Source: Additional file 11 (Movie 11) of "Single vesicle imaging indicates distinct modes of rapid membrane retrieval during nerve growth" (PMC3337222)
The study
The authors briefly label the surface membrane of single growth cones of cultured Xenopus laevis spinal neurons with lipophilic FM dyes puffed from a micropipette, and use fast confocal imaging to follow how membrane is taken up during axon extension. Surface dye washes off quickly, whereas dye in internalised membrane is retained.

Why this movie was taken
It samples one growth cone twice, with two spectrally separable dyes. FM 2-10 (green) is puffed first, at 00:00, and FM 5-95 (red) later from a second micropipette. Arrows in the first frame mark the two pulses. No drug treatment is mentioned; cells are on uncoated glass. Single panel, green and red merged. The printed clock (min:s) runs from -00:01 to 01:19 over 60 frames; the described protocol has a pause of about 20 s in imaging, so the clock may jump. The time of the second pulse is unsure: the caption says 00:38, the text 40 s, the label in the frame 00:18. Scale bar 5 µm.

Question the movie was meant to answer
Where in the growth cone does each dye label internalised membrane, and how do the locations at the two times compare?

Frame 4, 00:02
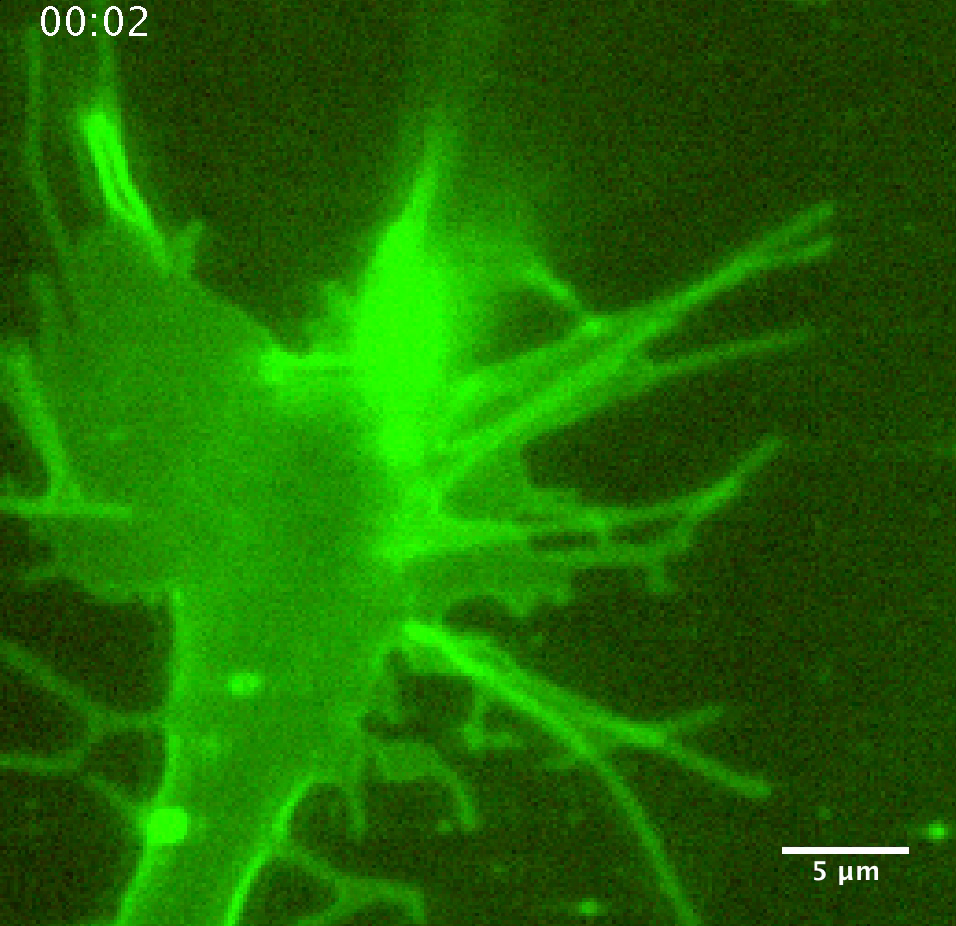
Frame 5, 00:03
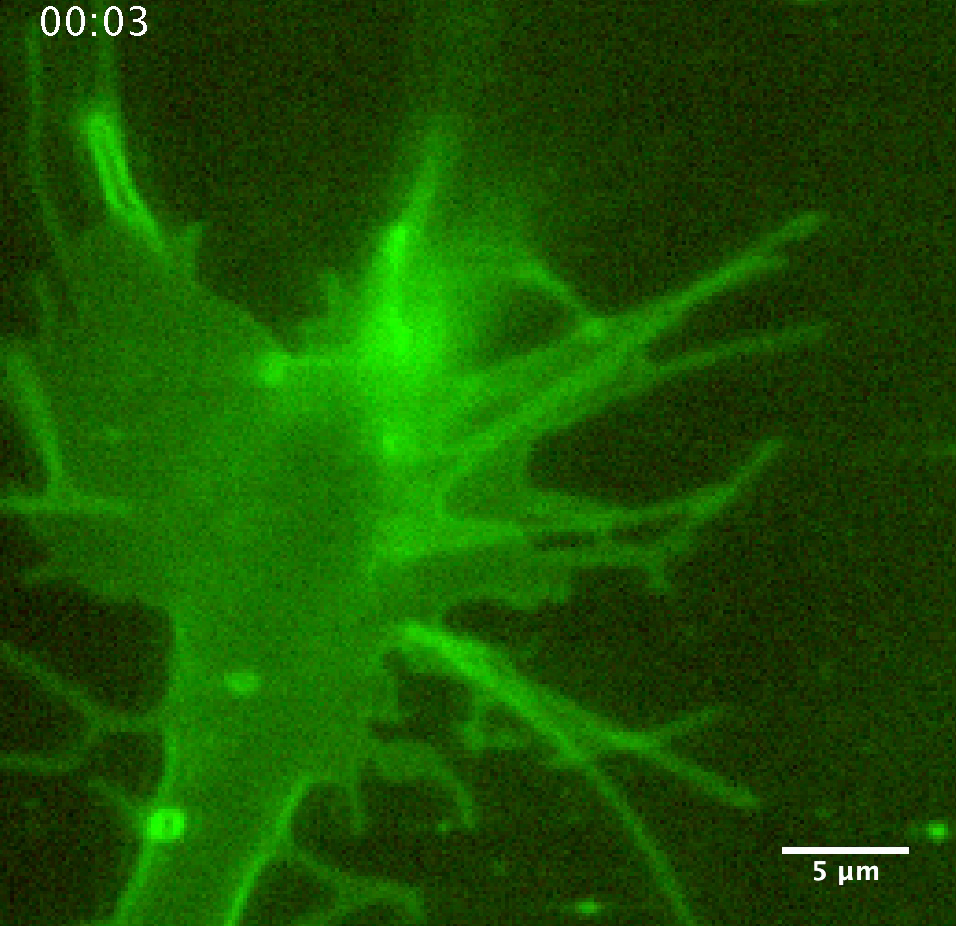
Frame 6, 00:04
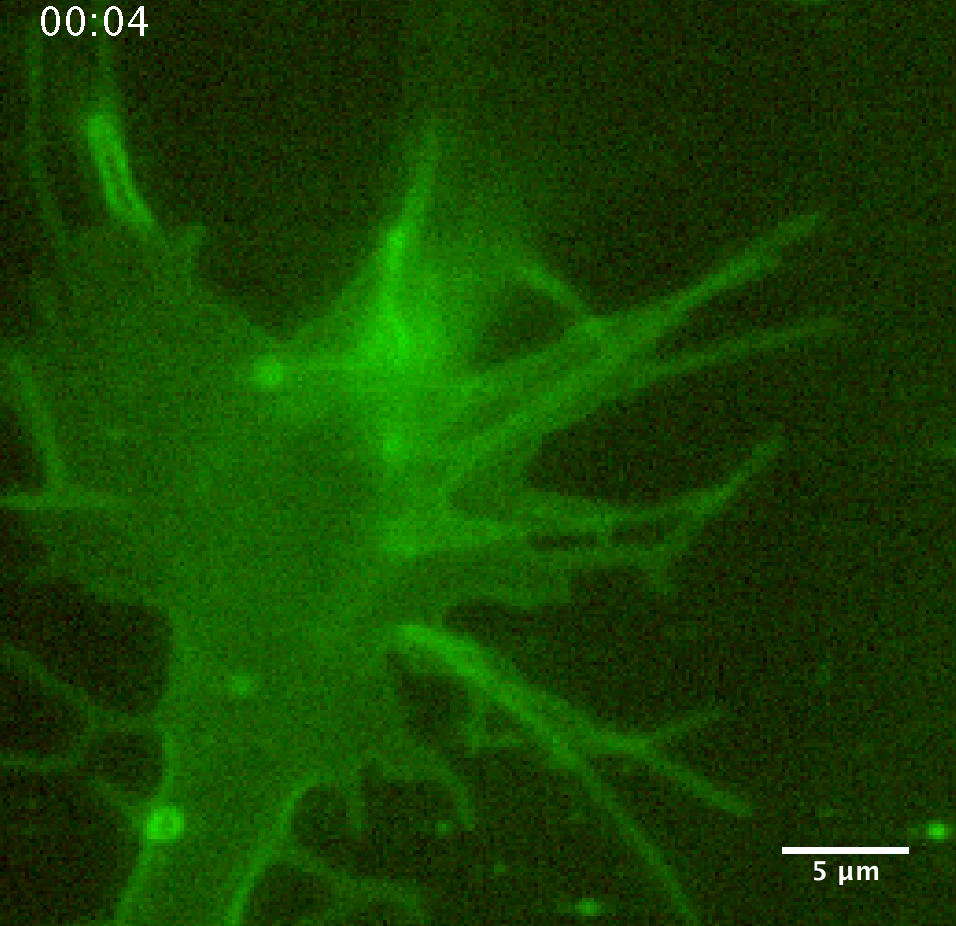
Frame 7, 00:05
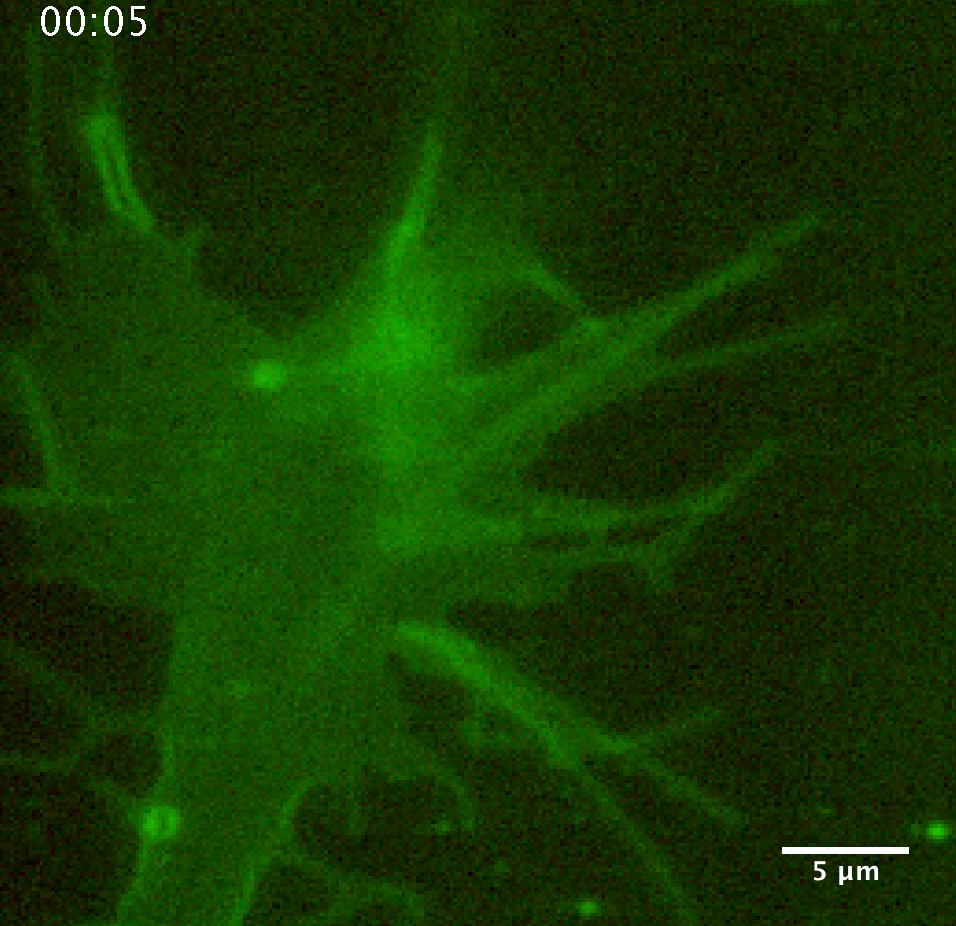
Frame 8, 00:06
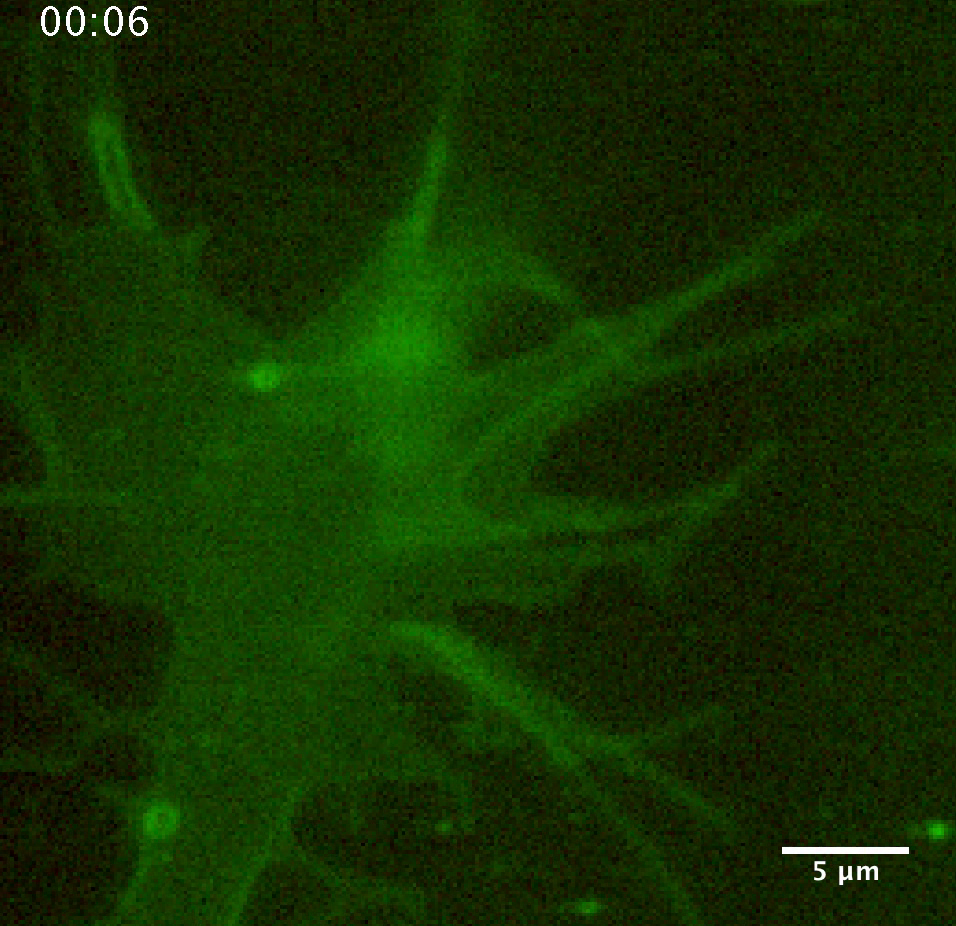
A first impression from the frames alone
One membrane body rounds, tightens and brightens while all accessible membrane loses FM 2-10. Seen: the body emerges from a bright edge fold, is round by 00:04, and by 00:09 is a compact oval brighter than at 00:07, while axon, lamella and filopodia fade. Known: washed FM dye should only decline unless labelled membrane is concentrated or moves into focus. Inference: a macropinosome may be closing and condensing about 5-9 s after labelling, its membrane compacting as fluid is lost or collapsing into folds. A fold rising into focus is the main rival.

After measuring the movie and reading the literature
A captured membrane body suddenly tightens and brightens
About eight seconds after a nerve growth tip was dyed, one micrometre-sized membrane body became narrower and about twice as bright in two seconds while the dyed membrane around it faded, but a single optical slice cannot show whether it shrank or moved into focus.

The decisive test is missing: this movie has one focal plane, no dextran and no quencher. The test that could be run went against pure compaction. What follows concerns one body in one growth cone.

After the FM 2-10 puff, a bright edge fold leaves behind one round body, visible by 00:03-00:04 at the end of a band leading to the distal ridge. The observation holds. From 00:05 to 00:07 the body sits on a plateau (contrast 81-91, about 1.4 by 0.86 um). Within two frames it steps to 175, narrows to 1.21 by 0.69 um, and stays so. The surroundings dim. Debris dims smoothly at constant radius, so neither gain nor whole-field focus explains the step.

The first reader proposed that constant total means compaction and rising total means focus. Total rises 1.4-1.5 times, which favours entry into the slice. The step also coincides with the body's fastest inward movement and with the start of a growth-cone shift. Before the step, totals in wide windows were falling. Shrinkage is not excluded: area falls 30%, and a body shrinking in all directions puts more membrane into a thin slice. Movie 10 shows what looks like a true refocus, a dim disc becoming a ring 1.9 times brighter. I cannot separate the two causes.

The body keeps its dye to 01:19. When FM 5-95 arrives, a nearby zone gains 65-99 red counts; the body shows 9-19, against 5-8 before. The small gain is present in all seven frames but within local variation. In the paper, vacuoles open to the surface took up the second dye in 12 of 12 cases, so the body is probably largely sealed by 00:40. Closure before the step is not shown.

No repeat is established. The screen picks 1 of 47 tracks here and 24 of 1,583 in five siblings, but I viewed only about six of those 24.

Figure 8B shows the finished body unmarked. The paper reports vacuole constriction and rounding into endosomes. Macropinosome shrinkage is general, measured over minutes in macrophages; rounding before detachment has been imaged in 3D. What remains new is a two-second step of unknown cause. Fast z-stacks with dextran would decide.

For reusers: the growth cone jumps 37 px between frames 17 and 18 while debris stays put, so frames clocked 00:16-00:17 probably follow the pause.

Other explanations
1. Axial movement of the body into focus, alone sufficient: about 45%. For: total signal rises 1.4-1.5x; the step coincides with faster inward movement and with the start of a whole growth-cone shift; it arose from a bright edge fold; an apparent refocus in Movie 10 turns a dim disc into a sharp, 1.9x brighter ring. Against: debris does not refocus, so only the cell would have moved; the signal then stays steady to the end rather than passing through focus. Untested without z-slices. 2. Whole-field focus, gain or display change: <5%; debris falls smoothly at constant radius and other structures dim. The filopodium widths are too noisy to add much. 3. Membrane fed in from the band: about 8%; the band leads to the body, but the 40 px aperture total also jumps, so supply would have to come from outside it or outside the slice. 4. Dye effect such as relief of self-quenching: about 4%; would not narrow the body. 5. Adhering debris: <3%; it arises from the edge after the pulse and moves with the growth cone. Shrinkage and axial movement can act together, so these are not exclusive.

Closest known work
Nearest: PMC3337222 (source, opened). Same cells and assay; it already reports sealed vesicles that largely exclude a second dye, vacuole constriction, and constriction into round endosomes. Differs: its narrowing vacuole vanishes rather than brightens, and the other constriction takes one to two minutes. What is left as new is only the two-second brightening step of one body, cause unknown. PMC6304743 (review, passages opened): shrinkage and concentration described as apparently universal in early macropinosome maturation; fluid contents, not growth cones. PMC9203271 (passages opened): macrophage macropinosomes fall to about 20% of volume between 5 and 15 min and dextran brightens about 50%, by ion and water loss; much slower. PMC8355319 (passages opened): lattice light-sheet; forming macropinosomes round up before detaching and moving independently. PMC10761761 (review, passages opened): actin- and dynamin-dependent constriction and pore closure in secretory cells; the shrinking there is of fusing vesicles. PMC8590015 and PMC8236918: not opened, abstract openings only.

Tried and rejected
Ellipse-disc versus Gaussian fits, to test for an early hollow vacuole: disc fits ran to their bounds and fitted no better, so the flat top seen by eye in profiles is not claimed. Gradient energy as a focus measure: useless, it scales with falling signal. Filopodium widths: too noisy for a firm focus test. Red comparison patch: missed its target in frames 9-19 and is chosen at the local red maximum from frame 20, so it shows only that uptake can be detected. The claim that the body gained no red was dropped: it gained a little in 7 of 7 frames. The claim that siblings lack the event was dropped: about 18 of 24 hits were unviewed. First sibling screen returned nothing and was rerun.

